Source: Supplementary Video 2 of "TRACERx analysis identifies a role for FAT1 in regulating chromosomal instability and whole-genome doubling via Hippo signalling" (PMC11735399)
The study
The authors take genes mutated in non-small-cell lung cancer, among them FAT1, deplete them in cultured human cells, and test how this affects DNA repair, chromosome stability and cell division.

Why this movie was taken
It is an example from a live-imaging experiment in which single cells were tracked by hand. The cells are hTERT-immortalised human retinal pigment epithelial (RPE-1) cells treated with FAT1 siRNA; Video 1 is the control siRNA counterpart. Single panel, phase contrast (grey) merged with fluorescence. Blue: H2B-mTurquoise, marking chromatin. Red and green are the FUCCI cell cycle reporters: CDT1 (red, high in G1) and mVenus-geminin (green, high in S/G2). Overlap with blue makes nuclei look magenta or purple (with red) or cyan (with green). The methods give widefield imaging every 20 min, started after 72 h of transfection; the interval is not restated for this clip and no clock is printed. Whether a replication stress drug was added is not stated. Scale bar 50 µm.

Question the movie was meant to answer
How do individual FAT1-depleted cells behave through the cell cycle and division, and what is the outcome for each cell?

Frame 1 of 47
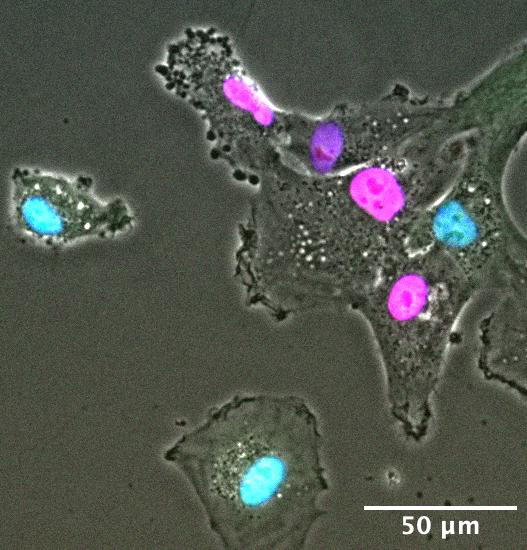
These RPE-1 cells are non-transformed epithelial cells that normally cycle with a stable, near-diploid chromosome set, and about three days of siRNA has been used to deplete FAT1, a giant atypical cadherin. Their FUCCI reporters follow two opposing degradation programmes. Known biology is that CDT1, which licenses replication origins, builds up in G1 and is destroyed once S phase starts, while geminin accumulates through S/G2 until APC/C removes it from anaphase onward. H2B shows the chromatin itself, so each cell's phase can be linked to how it divides and what its daughters inherit. The test is whether cells lacking FAT1 carry DNA damage into mitosis and missegregate chromosomes.

The population is asynchronous and entirely in interphase. Three nuclei in the cluster are strongly CDT1-positive, hence in G1, and a fourth has weaker CDT1, perhaps early G1 or near S entry. Three cells are geminin-positive, in S/G2: two isolated cells and one cluster member with a dimmer signal. No chromatin is condensed. Two G1 nuclei stand out: one is constricted into two unequal lobes, the other notably large. The lobes may record an earlier faulty division, or squeezing in that narrow cell; the large nucleus could mean extra DNA or simply flattening. One frame cannot decide.

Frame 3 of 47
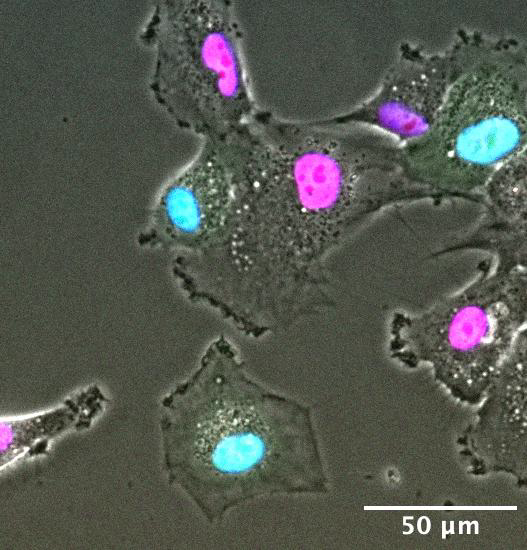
The cells are migrating through interphase and rearranging their contacts, with no division yet. The small isolated geminin-positive cell crawled to the cluster, its ruffled front leading and its nucleus behind, and now touches the large G1 cell. That is about 45 µm in two intervals, brisk for an RPE-1 nucleus; in the control clip, imaged every 20 min, about one nuclear step in twenty exceeds 20 µm, so no skipped timepoints need be assumed. Meanwhile a gap has opened between the large G1 cell and the lower G1 cell, with thin strands, probably retraction fibres, at its edges. The dim geminin-positive cell has left view, and a large, brightly geminin-positive cell has entered.

No followed cell has visibly switched FUCCI state. As its narrow cell spread, the lobed nucleus lost its tight waist and became indented, so squeezing explains part of that shape, though an inherited defect remains possible. The large G1 nucleus stayed large while its cell moved. Nothing here yet bears on chromosome segregation.

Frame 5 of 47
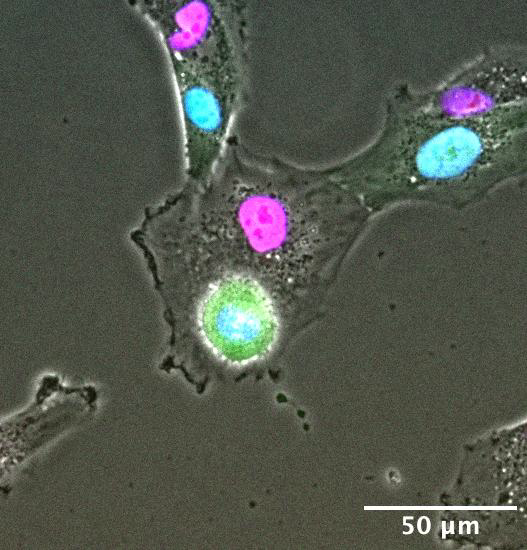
The once-isolated geminin-positive cell has entered mitosis, the first attempt in this clip. It first drew in to a three-pointed shape against the large G1 cell, with an intact oval nucleus, then rounded within one interval. Rounding is known to come from adhesion disassembly, cortical actomyosin tension and osmotic pressure; the beaded strand left behind is probably a retraction fibre. Geminin now fills the cell around a smaller, irregular chromatin mass, suggesting the nuclear envelope has broken down, though rounding also thickens the cell and brightens its signal. With geminin retained and no plate or separated chromatids resolved, it is probably in prometaphase, before APC/C triggers anaphase. Whether damaged DNA came with it cannot be seen.

The other followed cells keep their FUCCI states. The small geminin-positive cell migrated about 30 µm up beside the lobed G1 cell, whose nucleus stays deeply notched as it changes shape, making squeezing alone a less complete explanation.

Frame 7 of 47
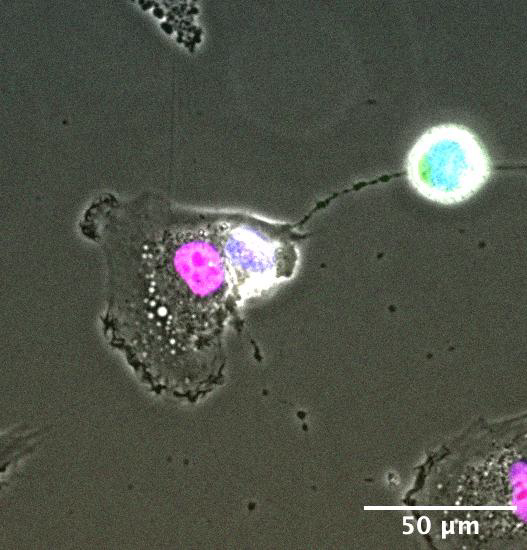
The first mitotic cell has left mitosis without visibly dividing. It first became less round while still full of geminin around one elongated, irregular chromatin mass. One interval later, the phase-bright cell respreading beside the large G1 cell, almost certainly the same one, has lost geminin and holds a single nucleus-like H2B mass, with at most weak CDT1. Geminin loss implies APC/C activation. No separated chromatid sets, furrow or sister is seen anywhere in the field, and the nearest edge was nearly 80 µm away, much farther than these cells have crawled in any interval so far, so a departed daughter is unlikely. Failed segregation or cytokinesis probably left the cell tetraploid. Slippage is a poorer fit, because it is usually described after prolonged mitotic arrest (PMC7098889) and this mitosis lasted under three intervals.

The large geminin-positive cell has now rounded into what looks like mitosis, shrinking to a phase-bright sphere where it had been spread. Beaded retraction fibres tether it to its old contacts, a footprint that can guide respreading. Its chromatin is still broad, so prophase or prometaphase is likely. The big G1 cell remains CDT1-positive. The lobed cell and its geminin-positive neighbour have left view.

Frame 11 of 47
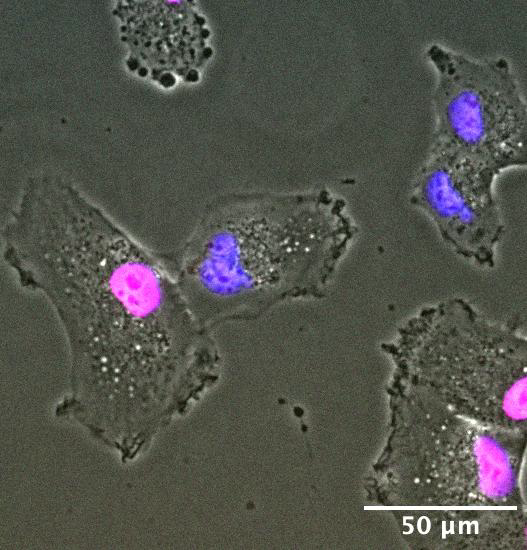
The large geminin-positive cell completed a two-way division, while the earlier mitotic cell settled into interphase with a single nucleus. The dividing cell stayed round and geminin-positive for one more interval. By the next, its geminin had largely gone, two chromatin sets had separated and a furrow had formed between them, as expected once APC/C destroys securin and cyclin B. The daughters then flattened within one interval, probably as falling CDK1 activity let adhesions rebuild. One nucleus is smooth and oval; the other is irregular, with a knob at one end. That could be a nuclear bud from a missegregated chromosome or just shape, and I see no clear bridge or laggard, though the bright halo could hide one.

The earlier cell spread widely, yet no sister appeared. Its large, notched nucleus now covers about 225 µm², more than the same cell's own G2 nucleus (about 170-180 µm²). Each new daughter's nucleus covers about 145 µm², roughly half its mother's 275 µm². That contrast strengthens the case for a failed division and tetraploidy, though flattening also enlarges nuclei. All three nuclei lack geminin and have weak CDT1, fitting early G1.

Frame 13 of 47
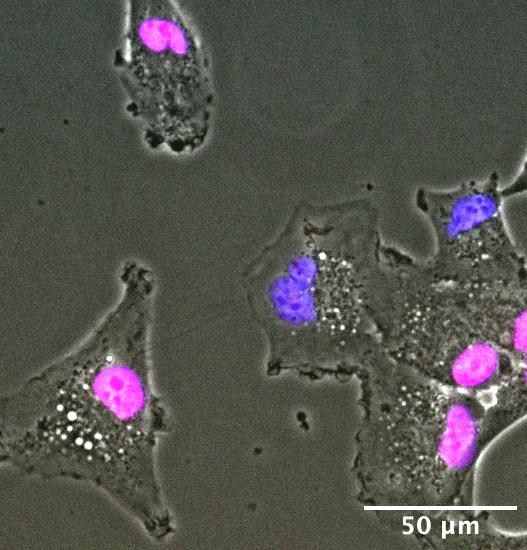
The post-mitotic cells remain in early G1 while migration reshuffles their contacts. The cell that never visibly divided pulled away from the large G1 cell and met the neighbouring G1 pair, its nucleus moving about 25 µm. Thin strands briefly spanned the gap. They are probably retraction fibres rather than a cytokinetic bridge, since the large cell was CDT1-positive throughout and cannot be the sister, and no H2B lies along them.

The undivided cell's nucleus now shows a smaller lobe and a larger one across a cleft that persists as the cell spreads and turns. Passing squeezing therefore looks unlikely. Chromatin enclosed as unequal, scattered masses after a failed mitosis is plausible, though two overlapping nuclei cannot be excluded.

Of the two daughters, the smooth-nucleus one has left view. The other's nuclear knob became a blunt taper, then a small projection, fitting pliable shape better than a discrete bud. Both visible post-mitotic nuclei still have little CDT1, which builds up gradually. A CDT1-positive cell with a bilobed nucleus has come into view, possibly the earlier lobed cell returning.

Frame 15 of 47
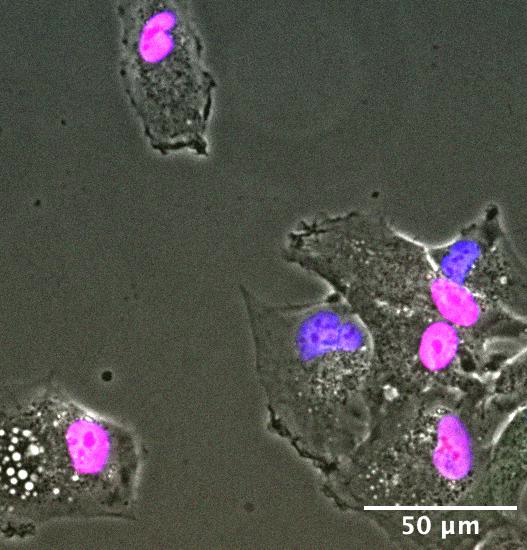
The post-mitotic cells remain in early G1, and the undivided cell's nuclear defect is proving durable. Its nucleus moved about 20 µm and turned roughly a quarter circle, yet the small and large lobes stayed together across the same cleft, as expected if they share one envelope or are tightly tethered. A faint seam where they meet means two abutting or overlapping nuclei remain possible. CDT1 is still low in this cell and in the visible daughter, whose tapered nucleus has shed no separate fragment.

The CDT1-positive bilobed cell briefly contracted, its margin covered in small blebs or ruffles, then respread within one interval. Its chromatin stayed uncondensed and CDT1 stayed high, which argues against mitosis or apoptosis; a burst of actomyosin contractility is more likely. The large G1 cell withdrew its long protrusions and moved off as phase-bright vacuoles accumulated, perhaps macropinosomes or lipid droplets. The lower G1 cell keeps its CDT1, without geminin, so it gives no sign of approaching S phase.

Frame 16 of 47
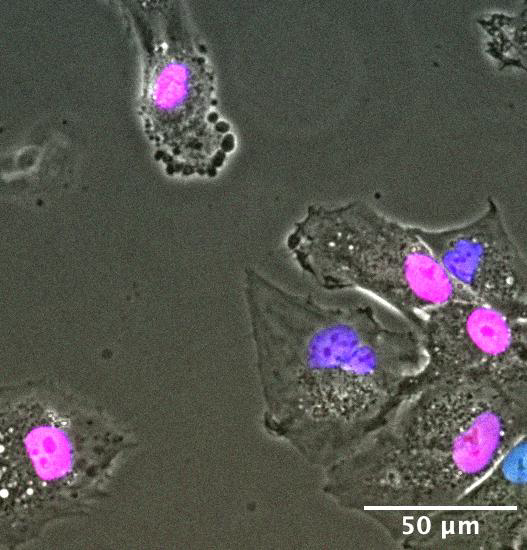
The undivided cell still carries its lobed nucleus and remains in early G1. Its two lobes shifted only a few micrometres and kept the same cleft as the cell pushed a rounded lamella toward the neighbouring pair, again as expected of a shared envelope or tight tether. CDT1 remains low here and in the visible daughter, whose tapered nucleus is now wedge-shaped against the adjacent G1 nucleus, supporting pliability over a fixed bud.

The CDT1-positive bilobed cell is blebbing again, with a row of phase-dark spheres along its front. Cortical contractility probably drives cytoplasm out where membrane detaches from cortex. Its nucleus has moved forward and looks compact, with at most a faint seam between lobes that are probably pressed together as the cell contracts, or turned from view. Persistent CDT1 and uncondensed chromatin still argue against mitosis or apoptosis.

The G1 pair's nuclei have separated with their cells. A geminin-positive S/G2 nucleus has entered view beside the lower G1 cell, which itself shows no geminin yet.

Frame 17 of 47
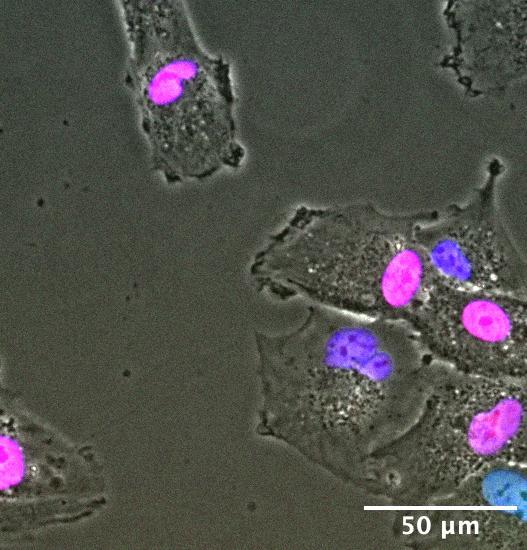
The CDT1-positive bilobed cell has ended its second blebbing episode, and its nuclear notch is open again. The row of spheres along its front is gone, replaced by a spread margin with ruffles, so the blebs were probably retracted as cortical actin reassembled beneath the membrane. Its nucleus again shows two lobes around a deep indentation, so contraction or turning had only hidden a persistent defect. Strong CDT1 still places this cell in G1.

The undivided cell keeps its large and small lobes in the same arrangement after its nucleus shifted about 5 µm. The small lobe now looks rounder, with a sharper boundary, so a closely apposed second nucleus remains possible. Its lamella has spread further along its neighbours. The visible daughter's nucleus has gone from wedge-shaped to more oval, again fitting pliability. Both post-mitotic nuclei remain low in CDT1, and no tracked cell has changed FUCCI state.

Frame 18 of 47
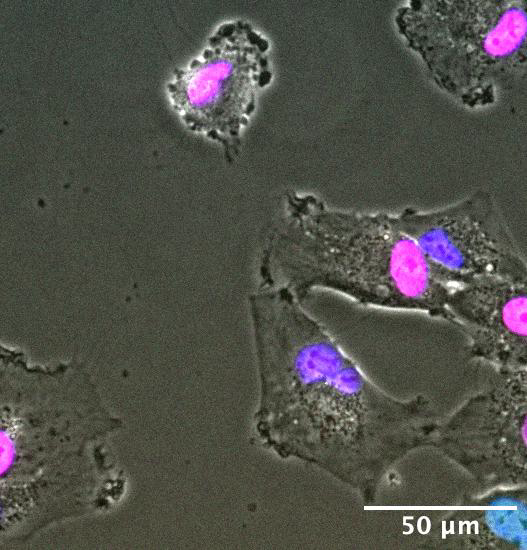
The cluster is loosening as neighbouring cells pull away from the undivided cell, opening a gap up to about 25 µm wide where its lamella had met the G1 cells. Its contacts persist at two points: a corner against the upper G1 cell and a stretched process toward the lower one. Opposed migration and contractility probably parted weak junctions. FAT1 is linked to adhesion and actin in other work, but this clip alone cannot tie the separation to its loss. The nucleus moved about 10 µm to the new free edge with both lobes still joined across the cleft, so release from its neighbours did not relax the defect.

The CDT1-positive bilobed cell has withdrawn its long rear extension and is blebbing a third time, now around its whole margin. Its notch remains visible though shallower, and its chromatin is uncondensed, so repeated contractility still fits better than mitosis or apoptosis. Both post-mitotic nuclei stay low in CDT1, and no tracked cell visibly changes FUCCI state.

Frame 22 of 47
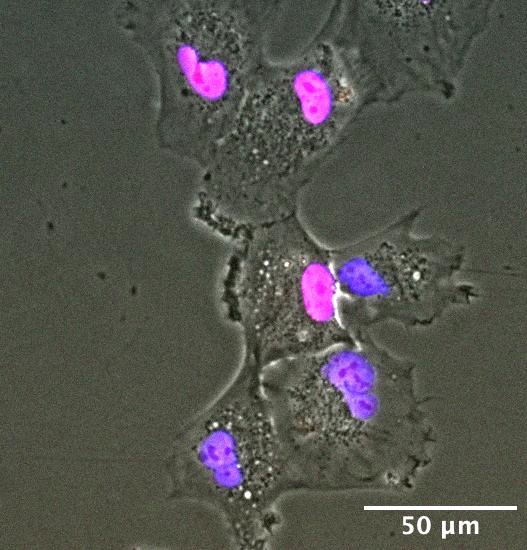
The loosened cluster is rebuilding contacts through migration, and the undivided cell keeps its nuclear defect in early G1. It regained a broad border with the upper G1 cell, then lost its long process toward the departing lower G1 cell. Its nucleus turned modestly, yet both lobes stayed together. The small lobe is rounder, and each contains H2B-poor spots, probably nucleoli, so it may be a sizeable chromatin compartment rather than a minor bud, either lobed or as two apposed nuclei.

A second low-CDT1, geminin-negative cell with an unequal bilobed nucleus crawled in, contracted, then touched the undivided cell and spread. It is unlikely to be that cell's sister: no second chromatin mass was in the field when the undivided cell left mitosis, and this nucleus covers only about 150-180 µm² against roughly 245 µm². The case for tetraploidy therefore stands. The newcomer could be the missing smooth-nucleus daughter, although that cell left from the opposite side, or more simply an unrelated cell.

The CDT1-positive bilobed cell stopped blebbing, contracted again, then spread against a G1 neighbour; its notch persists. No followed cell changed FUCCI state.

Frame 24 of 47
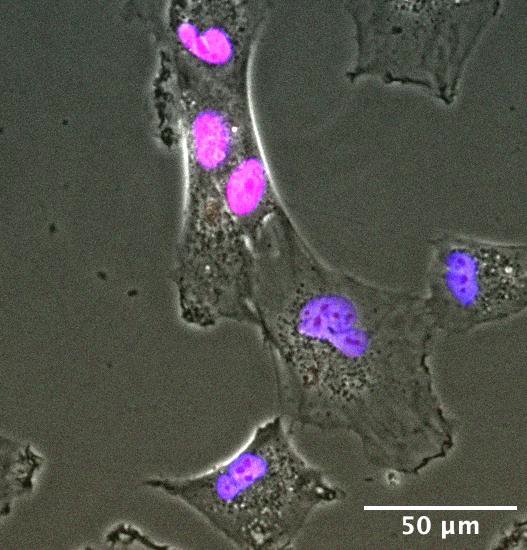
The cluster is being remodelled by pulling and crawling, while the undivided cell stays in early G1 with its nuclear defect intact. Its upper G1 neighbour first drew back from their shared border, leaving phase-bright, spiky attachments, then moved about 35 µm within one interval to line up with the other two G1 cells. The smooth, concave edge of that column suggests it is under tension. The undivided cell remained attached, stretching toward the column at one end and extending a lamella at the other. Its lobes kept their arrangement despite this strain, though the cleft now looks deeper.

The second bilobed cell lost its broad contact with the undivided cell and contracted, yet both lobes persist, so its defect also outlasts a shape change. Its larger lobe looks slightly richer in CDT1, perhaps early G1 accumulation or just greater thickness. The visible daughter crawled about 30 µm outward, and its nucleus relaxed from a taper to an indented oval, further evidence of pliability. No cell shows geminin or a clear FUCCI switch.

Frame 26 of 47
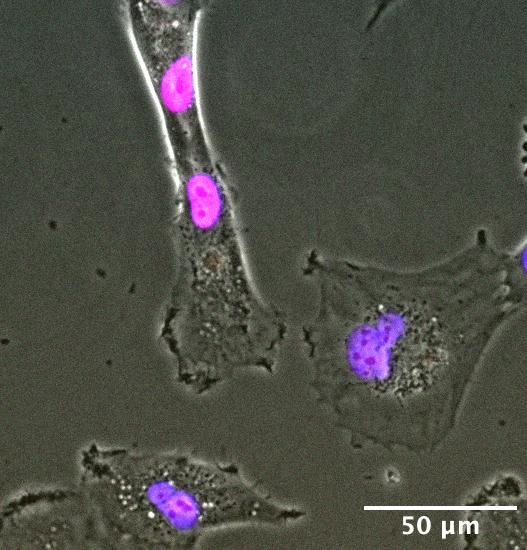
The undivided cell has broken free of the G1 column, and its nuclear defect survived the release. Its junction with the column first thinned to a stretched strip, then parted, leaving a gap of roughly 8 µm with ruffled margins on both sides; it now touches the visible daughter at its far edge. As it respread, its nucleus moved about 15 µm and turned roughly a quarter circle. The small lobe briefly appeared joined only by a narrow neck, then folded back against the large one. Such hinge-like movement fits two chromatin compartments linked by a thin nuclear bridge, or two tethered nuclei, better than a simple dent.

Within the column, two G1 cells probably slid past each other: one advanced with a broad lamella while its neighbour retreated, and both remain CDT1-high. The second bilobed cell contracted and respread again with both lobes intact; the larger still looks richer in CDT1, though thickness could explain this. No geminin has appeared, so no S-phase entry is evident.

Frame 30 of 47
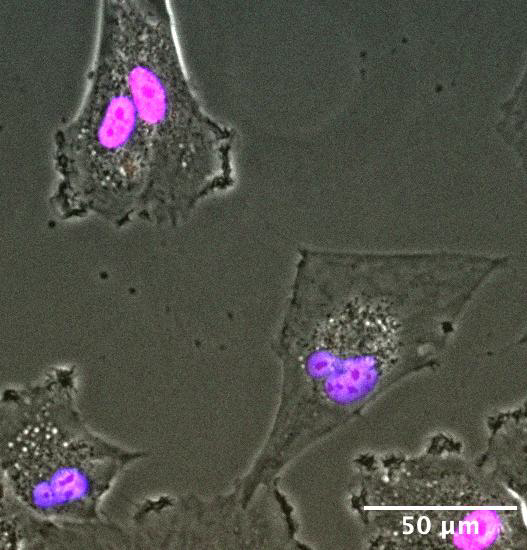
The undivided cell is probably moving into later G1, with its nuclear defect intact. CDT1 looks somewhat stronger, mainly in the large lobe, though thickness could contribute; no geminin has appeared. Its nucleus turned steadily through about a quarter circle, and the small lobe is now a distinct round body meeting the large one at a narrow junction. The concave side kept facing the granular perinuclear organelles as they turned too, so microtubule motors acting around the centrosome probably rotate the whole assembly. The cell also parted from the visible daughter's side while stretching a process toward cells below.

The G1 column offers a useful comparison: within one interval its end collapsed into a narrow, phase-bright strand, squeezing one nucleus thin, then fanned out again with that nucleus smoothly oval. Squeezing here is thus reversible, unlike the lobing in the undivided cell and the second bilobed cell, which still has both lobes. That supports a lasting defect, but not its origin.

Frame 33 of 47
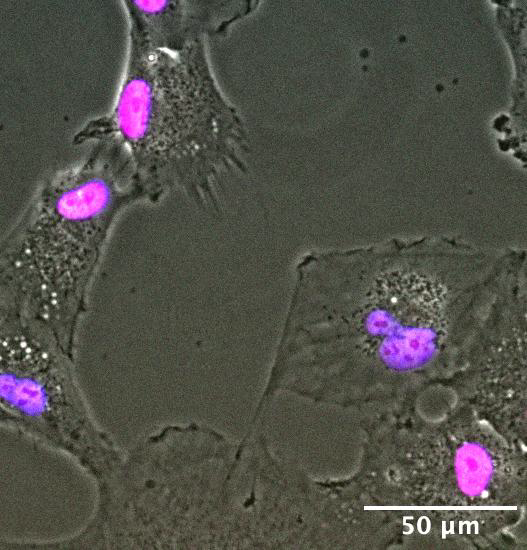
The FUCCI state is unchanged, and the cells are closing the gaps between them while the undivided cell's nuclear defect persists. A CDT1-high neighbour drove a ruffled lamella into the space beside the undivided cell. By now their margins meet or overlap, ruffling there has faded and only pockets of bare substrate remain, as contact inhibition of protrusion would predict.

The undivided cell drew in its lower process and moved its nucleus about 20 µm without much turning. A thin neck containing H2B now shows clearly between the lobes, favouring linked chromatin, probably in a continuous envelope, over two merely apposed nuclei. Both lobes contain CDT1 and nucleolus-like spots, so the small one is probably import-competent, unlike many ruptured micronuclei. CDT1 remains below the neighbours' level and geminin is absent, so my "later G1" reading stays tentative.

In the column, a phase-bright boundary opened between the paired nuclei, confirming two cells. One crawled away to meet the second bilobed cell, whose lobes persist; the other left retraction fibres.

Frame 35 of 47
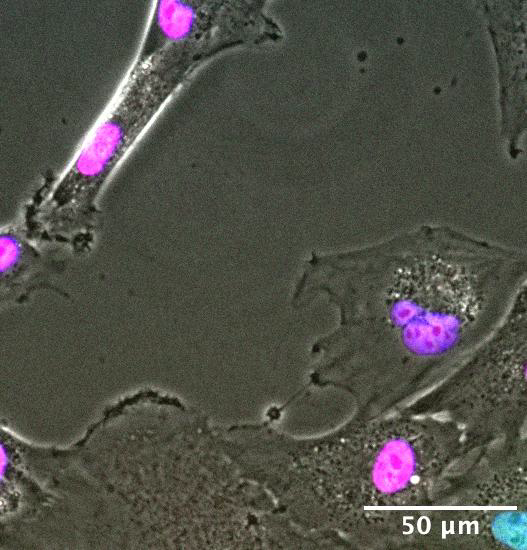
Contractile pulling has reopened the gaps that cells were closing, and the undivided cell's linked lobes came through it intact in G1. Its long straight edge, stretched out onto a large, flat, granular cell below, gave way within one interval to a thin beaded tether across bare substrate. The tether now ends where that flat cell meets the lower CDT1-high cell. It then shortened as the margin respread, so the contact inhibition I invoked last time was at best transient. The nucleus moved about 9 µm with neck, small lobe and nucleolus-like spots preserved, and CDT1 stayed below its neighbours' level without geminin.

The fan-shaped column cell retracted its spiky side and became a narrow, phase-bright strap, with a ruffled front reaching the G1 cell ahead as that cell crawled about 30 µm away. Its nucleus stayed smooth while it elongated, again unlike the persistent lobing.

The second bilobed cell has left view. A geminin-positive S/G2 nucleus has entered beyond the lower CDT1-high cell; its chromatin is uncondensed, so no new mitosis is under way.

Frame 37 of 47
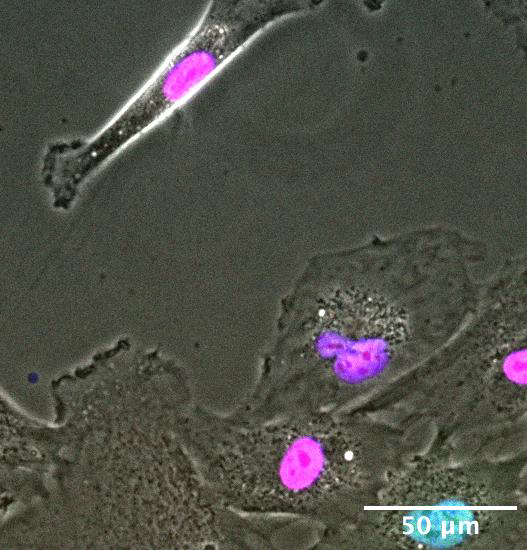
The lower group is now closing ranks and migrating together into open substrate, carrying the undivided cell's linked nuclear lobes with it. Within one interval the undivided cell filled its scalloped bays, lost the beaded tether and rejoined the lower CDT1-high cell. Both cells and the geminin-positive neighbour then kept moving the same way, by about 25-30 µm in all. Restored contacts may coordinate this movement, though each cell could simply be crawling toward free space.

The undivided cell's small lobe is less round and its neck looks broader, but the cleft persists beside the organelle cluster. This again favours a deformable connection between compartments that share an envelope. CDT1 remains below the neighbours' level and geminin is absent, so it is probably still in G1. The geminin-positive nucleus remains uncondensed.

In the column, the narrow link between two G1 nuclei stretched to a thin neck under tension. Within one interval the front cell then probably recoiled about 50 µm, because fine retraction fibres now cross the bare substrate where its ruffled front had been, and no second nucleus lies ahead of it.

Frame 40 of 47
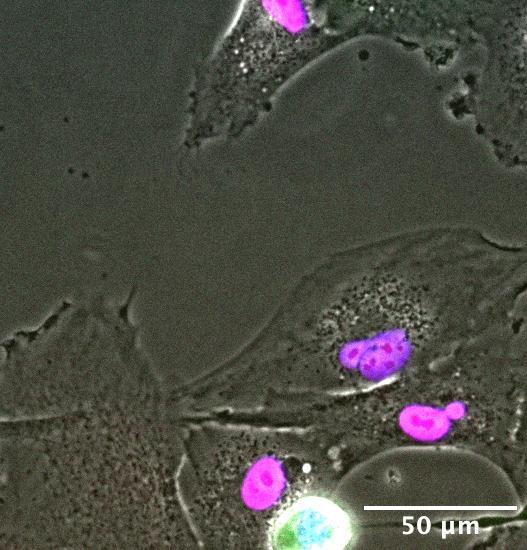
The geminin-positive cell beside the lower CDT1-high cell has entered mitosis. Its geminin was still nuclear one interval after the last note, then filled the cytoplasm around an irregular, compact H2B mass, showing that its nuclear envelope had broken down. By now it has rounded into a phase-bright sphere, with chromatin off to one side. Retained geminin and no separated sets suggest prometaphase, before APC/C acts. As it drew in, bare substrate widened between it and its neighbours.

A CDT1-high cell has moved in beneath the undivided cell, revealing a nucleus with a small round body at a narrow junction. The body looked like a short projection one interval earlier. It contains both H2B and CDT1, fitting a nuclear bud or an adjoining micronucleus; its origin was not seen.

The undivided cell's lobes have folded together across a sharp seam, hiding the neck, so a shared envelope remains unproven. CDT1 is still modest and geminin absent.

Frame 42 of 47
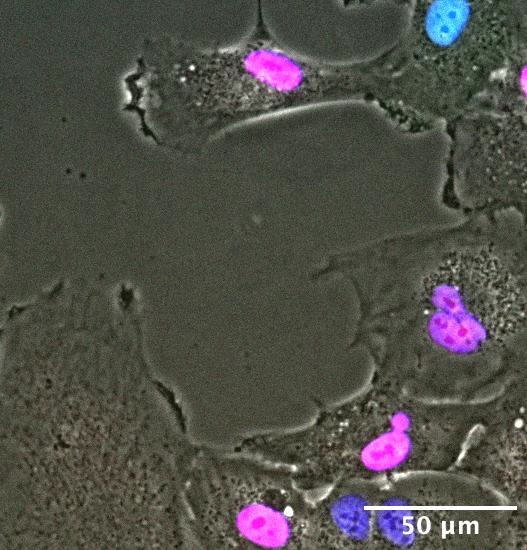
The cell in prometaphase has exited mitosis and made two similar-sized nuclei. Within one interval, its rounded body and geminin gave way to two separate H2B masses, as expected once APC/C is active. Both still have little CDT1, fitting early G1. Anaphase fell between frames, so lagging chromosomes or bridges cannot be excluded. The nuclei sit about 15 µm apart without a clear cell boundary, leaving completed cytokinesis or a binucleate cell possible.

The undivided cell pulled back from the large flat cell, opening bare substrate as its nucleus moved nearly 30 µm. Its small lobe swung outward and the H2B-containing neck reappeared, so the earlier seam was probably a fold and linked chromatin is again favoured. CDT1 is little changed and geminin absent, consistent with G1.

Its lower neighbour's small body turned roughly 45° with the main nucleus, staying at a narrow junction; this favours a bud over a free micronucleus.

